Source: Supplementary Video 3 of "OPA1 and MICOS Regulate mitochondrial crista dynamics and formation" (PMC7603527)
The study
The authors use a fast super-resolution light microscopy method, Hessian structured illumination microscopy (Hessian-SIM), together with electron microscopy, to look at mitochondrial cristae (the internal folds of the inner membrane) in cultured cells, and test what several mitochondrial proteins do to them.

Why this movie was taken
It is the knockout half of a pair; the partner movie shows wild-type mouse embryonic fibroblasts (MEFs). Here the live MEFs lack OPA1, a protein that mediates fusion of the inner mitochondrial membrane. Mitochondria are stained with MitoTracker Green (250 nM, 15 min), shown in grey; with this method the dye is used to see both the inner boundary membrane (the outline of each mitochondrion) and the cristae inside it. Single panel, labelled OPA1 KO. Each SIM frame took 0.1 s (10 ms per raw exposure); the printed clock runs from 0.1 to 9.0 s over 90 frames. Scale bar 1 µm. A red arrow is drawn in the first frame; the legend does not explain it.

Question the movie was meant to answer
What do mitochondria and their cristae look like without OPA1, and how, if at all, do the cristae change over several seconds?

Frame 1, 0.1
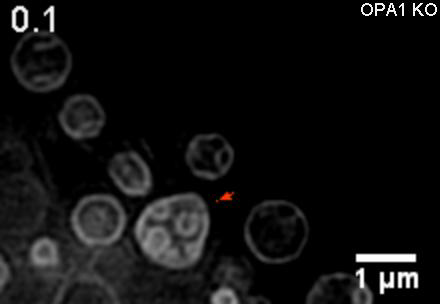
These mitochondria belong to a fibroblast that cannot fuse inner membranes. In normal fibroblasts, fission and fusion balance to give tubules. Mitofusins join the outer membranes and OPA1 the inner ones, and OPA1 also helps keep crista junctions narrow. The cristae carry the respiratory chain and ATP synthase, so their shape bears on energy production. The movie asks what cristae look like without OPA1, and whether they still rearrange within seconds.

At the start, the mitochondria in focus are separate spheres or short ovals, roughly 0.4 to 1.2 µm across, with no tubules, as expected when fission goes unopposed by fusion. Their roundness may also reflect matrix swelling, which one frame cannot test. MitoTracker Green outlines a continuous inner boundary membrane, but the cristae vary. Several mitochondria look nearly empty, with only short membrane pieces lying near the boundary or a small loop against it; others hold a diffuse central haze, perhaps cristae too fine or tilted to resolve. The largest, beside the arrow, is packed with ring-shaped inner membranes, which could be curved or vesicle-like cristae, or septa cut in cross-section; a single optical plane cannot show whether they connect to the boundary. Whether any of this membrane moves is still to be seen.

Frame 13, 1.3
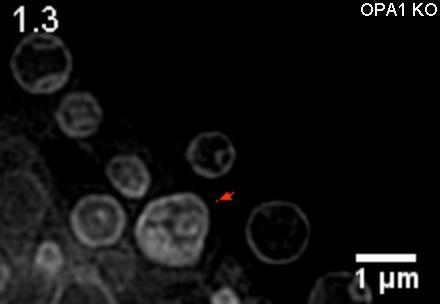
Inner membranes rearrange without OPA1 within about a second, while the mitochondria around them move by less than 0.1 µm. In the large packed mitochondrion, the ring facing the sparsest mitochondrion persists. The ring facing the chain stays distinct until about 1.1 s and then loses its outline. The ring facing the crowded cell interior blurs near 0.9 s, shows again at 1.1 s and blurs once more. Its boundary keeps nearly the same asymmetric shape, so whole-organelle rotation is unlikely. Curved cristae have probably shifted or tilted through the focal plane; merging cannot be shown from one plane.

In the mitochondrion at the far end of the chain, a crista lies against one pole as a lens-like profile and from about 0.7 s begins to slide along the boundary, by about 15° at 1.3 s. The flat crista opposite shifts by a similar angle in the same sense, so a slight turn of the whole sphere could explain both. Its smaller neighbour's haze resolves into two short bars, supporting the idea of cristae previously too tilted to resolve. The sparsest mitochondrion begins with several short membrane fragments and a small pocket at its boundary, and most of these fade from view; they may have left the plane or sunk below detection as it dims. None divides or fuses, so most change is internal, probably thermal motion of flexible membrane.

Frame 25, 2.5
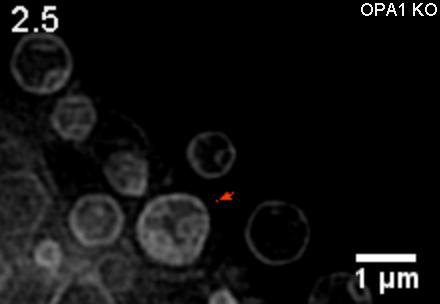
Individual cristae reposition within a mitochondrion without OPA1, even while its other cristae stay put. In the mitochondrion at the far end of the chain, the lens-like crista keeps sliding along the boundary, fastest between about 1.5 and 1.9 s, and moves another 18° or so (about 0.15 µm) by 2.5 s, ending as a slanted loop. The flat crista at the opposite pole shows no net shift now, which argues against the whole sphere rolling. Either the loop's attachments slid along the inner boundary membrane or the sheet swung about fixed ones; the junctions are too small to see.

The large mitochondrion begins to round up: the corner beside the arrow smooths out and its long-to-short axis ratio falls from about 1.08 to 1.04, while its area changes by only about 2%. The outline may be relaxing, or the organelle tilting. It keeps the ring facing the sparsest mitochondrion, and a membrane-poor matrix space beside it becomes clearer. The neighbouring sphere's inner spot weakens while its boundary stays sharp, probably because a crista left the focal plane. The small oval dims and loses its crisp outline, so it has probably drifted in depth and its cristae cannot be judged. The loop in the small sphere stays against the boundary, suggesting a lasting attachment. No fission or fusion is visible.

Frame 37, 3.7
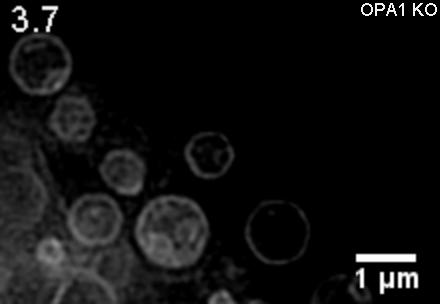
The cristae of the large mitochondrion return to view, so its inner membrane is shifting among arrangements rather than being lost. The small ring facing the chain is distinct again by about 2.7 s, and the ring facing the crowded cell interior regains an outline from about 3.3 s. This favours the earlier idea that they had tilted or moved out of focus, over merging, though one plane cannot prove they are the same membranes. The ring facing the sparsest mitochondrion persists throughout but ends more oval, suggesting a flexible compartment. The boundary finishes rounding, becoming nearly circular by about 3 s, with no increase in area, so this is a shape change or modest tilt rather than swelling.

In the mitochondrion at the far end of the chain, the previously steady flat crista slants and slides about 30° along the boundary between 3.1 and 3.7 s. The opposite loop does not follow, so this is again one crista moving on its own rather than the sphere rolling. Its smaller neighbour exchanges parallel bars for a mesh-like pattern. The small oval regains a crisp outline, supporting depth drift. The sparsest mitochondrion is now almost empty, with one membrane spot left beside its boundary, and none divides or fuses.

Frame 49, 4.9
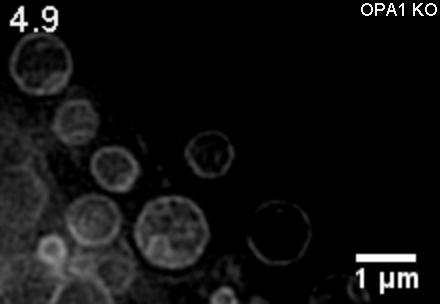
The inner membrane keeps rearranging without OPA1, but its most stable compartment holds for now. In the large mitochondrion, the ring facing the sparsest mitochondrion is sharpest and roundest near 4.1 s and still recognisable at 4.7 s; by 4.9 s it is hard to separate from the fine mesh around it. One weak frame as the organelle dims cannot show that the compartment has come apart. The ring facing the cell interior persists and ends as an arch against the boundary. The boundary hardly changes, so much of this motion is probably internal.

The small oval drifts about 0.15 µm toward its outer neighbour in the chain, which shifts about 0.06 µm toward it, and its outline becomes sharper and rounder, so it has probably also moved or turned in depth. Their boundaries stay separate, so this is approach without fusion; cytoskeletal pulling or diffusion could cause it. In the far-end mitochondrion, both cristae turn back by roughly 10 to 20° together from about 3.7 to 4.5 s, as expected of a slight turn of the whole sphere; the flat one is faint at 4.9 s while the loop stays at the boundary. The sparsest mitochondrion gains no visible cristae, and gaps appear in its faint outline.

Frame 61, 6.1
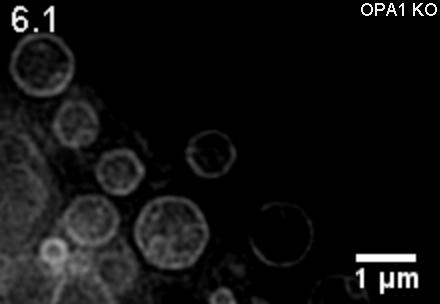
Cristae without OPA1 keep shifting between visible arrangements. In the large mitochondrion, the ring facing the sparsest mitochondrion stands out again from about 5.1 to 5.9 s, ending flattened, so the compartment had not come apart at 4.9 s; only at 6.1 s is its closed outline gone. The arch on the cell-interior side narrows into a small ring that still touches the boundary, and the chain-side ring is distinct at 5.1 s and faintly again at 6.1 s. The boundary holds its size and shape. In the far-end mitochondrion, the flat crista is back at 5.1 s and appears as a curved sheet at 5.9 s before weakening again, so its fading was not loss. Its smaller neighbour ends with a small ring beside the boundary. The small sphere's loop, already fading, falls abruptly relative to its boundary between 5.7 and 6.1 s, so my suggestion of a lasting attachment there is less secure.

The former small oval, third along the chain, reverses: it moves back about 0.1 µm toward the large mitochondrion, with a corner in its boundary on that side, and becomes nearly circular. A back-and-forth path fits a tether or wandering better than steady transport. They remain separate. The sparsest mitochondrion's outline grows more broken, but weak dye or tilt could explain this without rupture.

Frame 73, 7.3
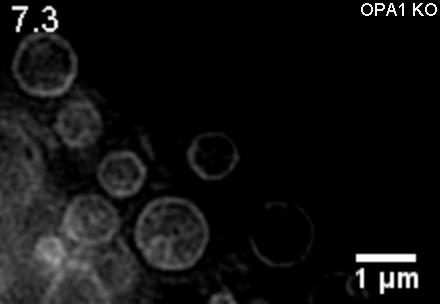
Inner membranes are still rearranging without OPA1, and cristae lying against the boundary shift in and out of view too. In the far-end mitochondrion, a curved sheet near one pole and the loop at the opposite side are both visible around 6.3 s. By 7.3 s neither has a clear outline, though the boundary stays sharp, so they have probably tilted rather than vanished. In the large mitochondrion, the crista on the cell-interior side opens again into an arch against the boundary around 6.7 to 6.9 s, while the chain-side ring fades and no lasting ring re-forms facing the sparsest mitochondrion. The neighbouring sphere briefly shows a compact membrane spot at 6.4 to 6.5 s, then a diffuse mesh.

The smallest, brightest mitochondrion changes from a hollow ring to a blurred, partly filled disc, most simply explained by movement in depth that brings its curved cap into the plane. The three outer chain members and the small sphere shift about 0.04 µm in roughly the same direction, but the large mitochondrion and its neighbouring sphere do not, so this is local motion of the cytoplasm rather than stage drift. The small sphere's cross-section has widened steadily, by about 7% since the start, through slow swelling or movement toward its equator. None visibly divides or fuses.

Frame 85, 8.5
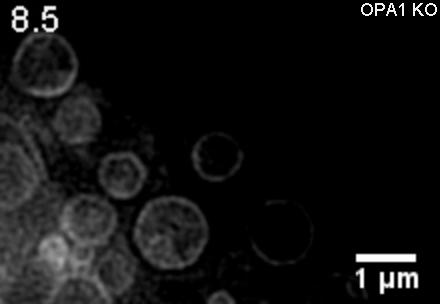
Some cristae without OPA1 are still changing arrangement after more than 8 s. In the large mitochondrion, the arch on the cell-interior side blurs into a mesh around 7.9 to 8.3 s, then a curved membrane reappears there by 8.5 s beside a membrane-poor pocket of matrix, so this site has repeatedly lost and regained a visible crista. The neighbouring sphere shows a curved inner profile at about 7.9 s that dissolves into haze within a few tenths of a second. Elsewhere the fine mesh changes from one frame to the next, and in dim mitochondria much of that is probably reconstruction noise rather than membrane motion.

The smallest, brightest mitochondrion is hollow again by 7.7 s, which supports movement in depth over filling of its matrix. Mitochondria in the crowded part of the cell gain clearer outlines and the diffuse signal around them keeps rising, either because deeper organelles approach the plane or because dye is leaving mitochondria. The small sphere moves about 0.07 µm away from the chain, which does not follow, so this is its own motion rather than stage drift. The far-end mitochondrion's boundary shows no lasting change of shape. The sparsest one dims further, probably from defocus or bleaching. None visibly divides or fuses.

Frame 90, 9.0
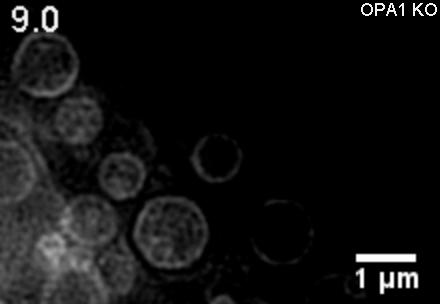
Only the coarser cristae can still be followed as the recording ends, and the organelles stay separate. In the large mitochondrion, the membrane-poor pocket beside the crista on the cell-interior side partly fills near 8.7 to 8.8 s and opens again by 8.9 s, a flicker rather than a lasting change, and at 9.0 s that crista is a small ring near the boundary. A short flat crista is faintly visible again near the pole of the far-end mitochondrion.

The third chain member looks less angular by 8.9 s, but its proportions have been nearly circular for over 2 s, so this is no clear sign of a pull relaxing. The sparsest mitochondrion has regained no resolvable cristae since its early fragments faded.

Over 9 s, then, OPA1 loss leaves round mitochondria with uneven crista content but does not freeze their inner membranes. The large mitochondrion and its neighbouring sphere keep their size, while the small sphere, the sparsest one and the far-end one have widened gradually by roughly 3 to 9%, which could be slow swelling or movement toward their equators. The mitochondria near the cell edge dim as diffuse signal near the cell body rises. Whether cristae move faster or slower than normal needs the wild-type movie, and the finest mesh changes may largely be reconstruction noise.

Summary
In fibroblasts, OPA1 joins inner mitochondrial membranes and is known to help keep crista junctions narrow. Without it, fission is unopposed by complete fusion, fitting the separate spheres and short ovals here. Crista content differs between neighbours from the start. At 0.1 s the largest mitochondrion holds several inner rings, while others hold a few membranes; the sparsest loses its few fragments from view by about 2.5 s. In the largest, two rings blur by 1.3 s and reappear by about 3.4 s. The ring facing the sparsest mitochondrion lasts, changing shape, until about 5.9 s, and the site on the cell-interior side repeatedly loses and regains a curved membrane until 9.0 s. This mitochondrion also rounds up between about 1.9 and 3 s without gaining area. In the far-end mitochondrion, one crista slides about 35° along the boundary from 0.7 to 2.5 s, and the opposite one about 30° between 3.1 and 3.7 s, mostly at different times. Thermal membrane motion and tilt through the focal plane probably both contribute. The third chain member moves about 0.15 µm outward and partly back; none visibly divides or fuses. Three mitochondria widen gradually by roughly 3 to 9%, while the largest and its neighbouring sphere do not.

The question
Partly. Without OPA1, mitochondria are round and separate, with sparse, uneven cristae: short sheets and loops near the boundary, rings or mesh, and few ordered stacks (0.1 and 2.5 s). The partner wild-type movie shows tubules with closely spaced transverse cristae. Cryo-electron tomography of other Opa1-knockout fibroblasts found fewer straight and more globular cristae, with wider junctions (PMC10897290), so some rings here could be globular cristae. The knockout cristae are not frozen; they change position, outline and visibility over about half a second to several seconds. The clearest evidence is the large mitochondrion at 0.1, 2.5, 4.1 and 5.9 s, and the far-end mitochondrion between 0.1 and 3.7 s. Faster flicker of the late mesh is largely indistinguishable from noise. One plane cannot separate crista fusion, splitting or detachment from tilting. Wild-type cristae also shift over seconds, so motion alone is not special to the knockout; whether OPA1 loss changes its speed needs matched measurements.

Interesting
1. Several mitochondria round up or widen, those near the cell edge dim, and diffuse signal near the cell body rises nearly threefold. This could be light-induced stress, with mild swelling and dye leaving mitochondria; with another inner-membrane dye, strong illumination caused swelling and dye release, read as lost membrane potential (PMC9907107). Confidence is low: tilt or drift of the focal plane could mimic it. Varying the light dose, with fast volume imaging and a matrix marker, would test this.

2. The small sphere's loop fades relative to its boundary from about 3 s, drops sharply near 6 s and is gone by 7 s. A crista may have lost its attachment or flattened into the boundary. I am sure it left view, unsure why; dimming of this sphere exaggerates the loss. Three-dimensional imaging with labelled MICOS (the crista-junction complex) would help.

3. Neighbours differ in crista content, and the sparsest dims most, by about 70%. They might differ in inner-membrane composition or potential after repeated fission without content exchange. The difference is clear, the cause a guess. TMRM (a potential-sensitive dye), mtDNA labelling and OPA1 re-expression could test it.

